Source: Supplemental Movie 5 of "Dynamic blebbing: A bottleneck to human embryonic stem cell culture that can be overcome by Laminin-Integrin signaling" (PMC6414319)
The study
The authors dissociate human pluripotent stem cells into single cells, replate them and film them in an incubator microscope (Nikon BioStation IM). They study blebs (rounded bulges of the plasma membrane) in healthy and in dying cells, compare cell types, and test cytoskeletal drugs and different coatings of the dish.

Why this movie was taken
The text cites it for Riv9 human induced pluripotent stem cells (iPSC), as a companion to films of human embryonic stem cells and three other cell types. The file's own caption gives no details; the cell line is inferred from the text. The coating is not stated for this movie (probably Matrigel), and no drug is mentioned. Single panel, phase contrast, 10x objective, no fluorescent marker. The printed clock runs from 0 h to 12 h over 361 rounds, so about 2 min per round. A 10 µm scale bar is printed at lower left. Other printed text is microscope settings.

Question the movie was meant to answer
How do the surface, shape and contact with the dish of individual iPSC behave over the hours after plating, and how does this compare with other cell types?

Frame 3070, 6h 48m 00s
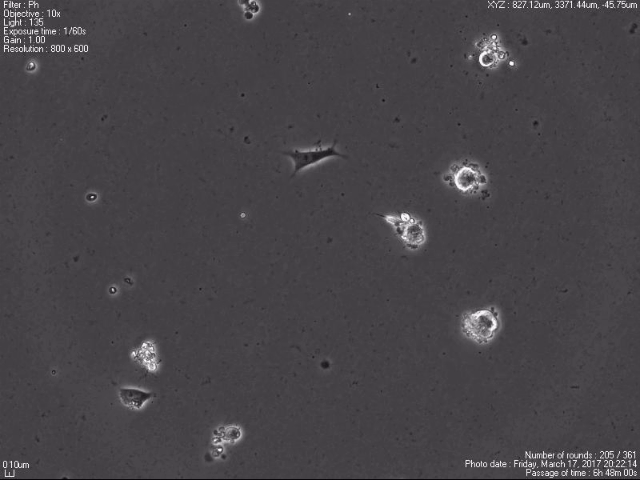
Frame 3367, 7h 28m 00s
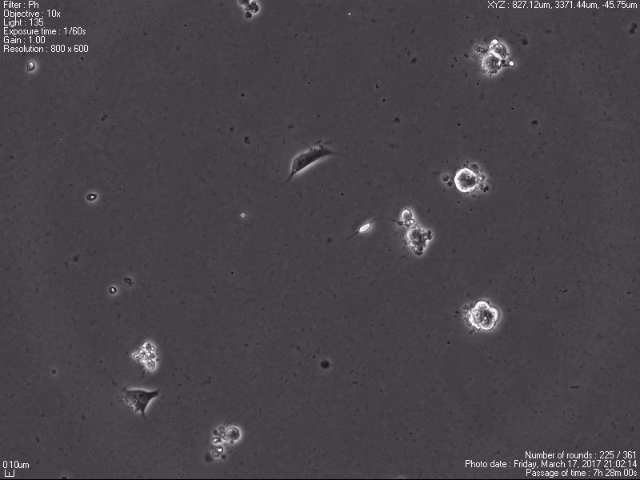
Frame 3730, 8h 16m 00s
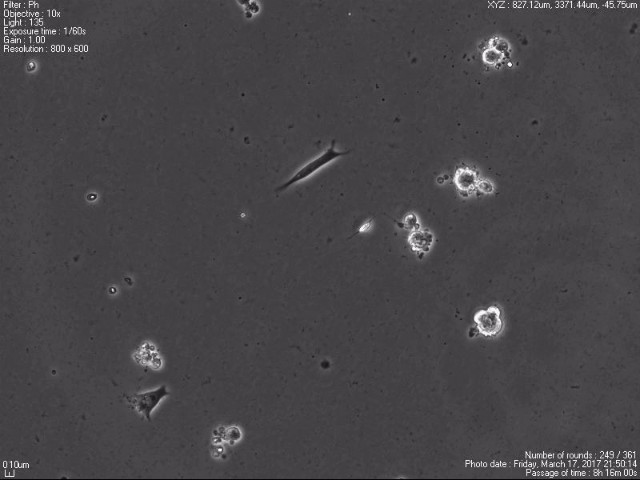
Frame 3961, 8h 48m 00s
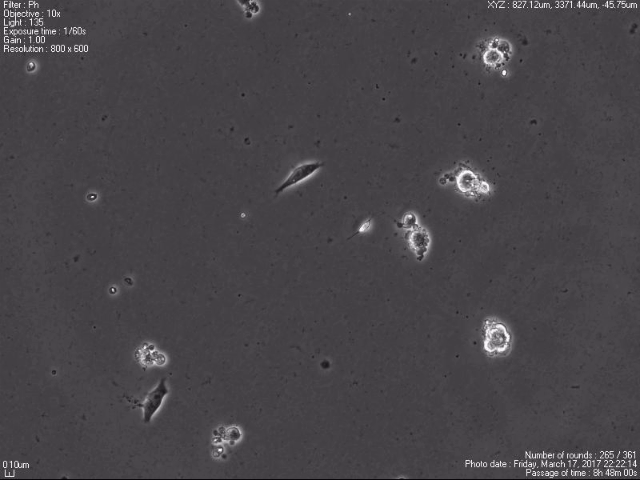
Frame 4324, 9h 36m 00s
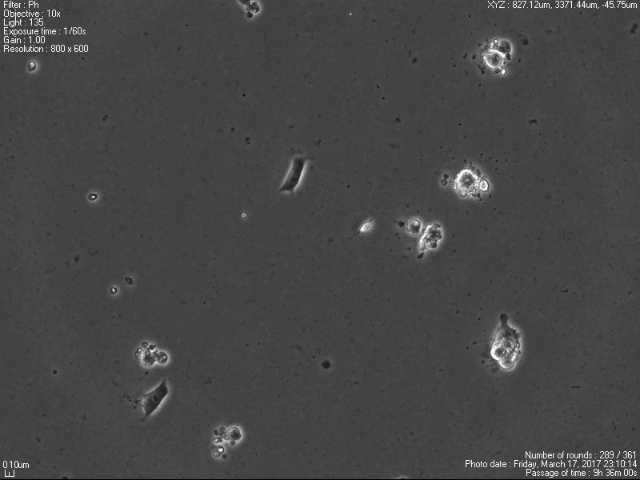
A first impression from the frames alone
A blebbing cell leaves its gripping parts behind one after another while its main body never spreads. Frames: the cell sheds a spindle led by a fine process at about 6h50m-7h10m. The body then moves off its upper lobe from about 9h36m. A dark tip at the body's lower end at 9h36m stays at one spot on the dish to 12h while the body moves away. The lobe's strand also ends in a fixed bead. Inference: the cell does form adhesions, but cortical contraction may squeeze the adherent pieces off at narrow necks, so grip is lost by fragmentation rather than never formed. The notes treat the spindle and lobe separately and do not mention the stranded foot. This would be a route to failed attachment different from simple rounding or apoptosis.

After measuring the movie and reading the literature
Blebbing stem cell body separates from quiet pieces
In one film, one bubbling human stem-cell object broke into a main body that kept bubbling and moved away and several quiet pieces that ended fixed on the dish, but one of these had travelled by itself, and the film cannot show whether the pieces are torn-off grips, shed cell material, or a dead neighbouring or daughter cell.

What cannot be tested comes first. This film has no label for adhesions, DNA, membrane or caspase, no drug, and frames about 4 min apart. The proposed mechanism, contraction squeezing gripping parts off a living cell, is untested. The sequence was seen in 1 of 8 objects, in 1 movie; the only other film long enough to show it, on laminin-521, did not in the frames sampled.

What is seen is mostly as described. A dark foot appears at the body's lower edge at about 6.5 h, creeps about 15 px outward, and stops. From 9.4 h it stays within 0.2 px (SD) after drift correction, while the body moves about 22 px between 9.3 and 10.5 h. The lobe is left at the same time, with a strand drawn between it and the body, and the bead on its far side is fixed. The bead at the strand's other end was seen only by eye.

One of the three pieces contradicts the account. The spindle travelled about 28 px in 40 min behind its own process while the body moved about 2 px. It was not left behind.

Lobe and spindle become quiet (0.15 and 0.17) and the body stays active (0.70). Activity alone does not show that the body is healthy: a neighbour read 0.62 while breaking up. At 5.7-6.3 h the central object was also as bright as that neighbour, though this measure failed on a second control. Early death of part or all of the object is therefore open. So is a start as two cells, given two early compartments and a large area, and an abnormal division at 5.6-6.1 h. Debris near the body vanishes as the foot appears, but is too faint to be all of it. Fixed dark spots also lie where a spread cell and the top object had been, 3 of 3 objects tested, so they do not mark a special failure of attachment.

The source paper plots Riv9 cells only to 100 min. It says in general that blebbing cells shed pinched-off cytoplasm, and shows caspase signal in hESC on Matrigel at about 3 h 40 min. The nearest opened mechanism is blebbisome release, in which a retracting cell leaves an attached part joined by a nanotube; those pieces keep blebbing and these do not. The footprint of dying cells is also close.

I judge this one new example of known shedding or fragmentation, with the cause undecided.

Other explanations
(1) Two or more cells from the start, one dying (about 0.27). FOR: two dark compartments around frames 901-1201; halo-inclusive median area 1036 px over 0-5.6 h against 700-861 px for three smaller neighbours; lobe 528-560 px against 481-519 px for a mitotic-round neighbour. AGAINST: one smooth round object by 5.3 h; its area falls to 740 px, within the single-cell range; halos inflate all areas.

(2) Abnormal, unequal division at 5.6-6.1 h (about 0.12). FOR: round at frames 2401-2521, two-lobed at 2551, two bodies with a neck at 2761. AGAINST: the one clear mitosis in the field is smooth and even; this is irregular and multi-lobed. No DNA label.

(3) Gripping parts torn off one living cell by its own contraction (about 0.07). FOR: fixed foot, fixed lobe bead, drawn strand. AGAINST: 1 of 3 pieces moved by itself; the foot crept about 15 px before fixing; the pieces are quiet, while blebbisomes keep blebbing; fixed spots also lie beside other objects.

(4) Foot is swept-up dish debris. Particles near (418,231) and (425,240) vanish at about 6.2-6.5 h, as the foot appears. Their summed darkness in any one frame is at most 311, below all nine foot readings (345-544), so they cannot be the whole foot at equal focus; a contribution is not excluded.

(5) Drift, focus or compression: drift is real (up to about 2.7 px) and corrected; it does not explain 22-28 px movements.

Remaining probability, about 0.09: none of these or a mixture.

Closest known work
Nearest opened: PMC11906356 (blebbisomes, passages). SAME: in one retraction event part of the cell stays attached, joined by a membrane nanotube that is severed; release depends on myosin IIB. DIFFERENT: motile cells; released pieces keep blebbing, whereas these are quiet.

PMC12528690 (footprint of death, passages opened). SAME: a retracting cell leaves remnants fixed to the dish, ROCK1 regulated, with vinculin. DIFFERENT: induced apoptosis and many thin branches; apoptosis is untested here.

PMC6414319 (source, opened). SAME: pinched-off cytoplasm from blebbing stem cells. DIFFERENT: no fixed foot or stepwise sequence.

Abstracts only, not opened: PMC4490561 (apoptotic beads-on-a-string); PMC7617726 and PMC11473597 (migrasomes); PMC4110749 (hESC time-lapse bottlenecks).

LEFT AS NEW: only a single timed example, in one unspread iPSC object, of quiet pieces and a fixed foot parting from an active body.

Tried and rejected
Stage drift as cause of movement or fixity: corrected. Swept debris as the whole foot: too little darkness. Area as a one-cell or two-cell test: inconclusive; neighbour areas in a check used wrong crop centres and are discarded. Dark/bright pixel fractions as a test of dynamic or apoptotic blebbing: the control failed, since a fragmenting neighbour was not separated. Activity as a test of life: fails for the body, since a fragmenting neighbour also reads 0.62. Automatic outlines merged lobe and body before about 10.2 h; a restricted window was used. Strand-end bead: not detected automatically. Bleb retraction time: not measurable at 4 min steps.

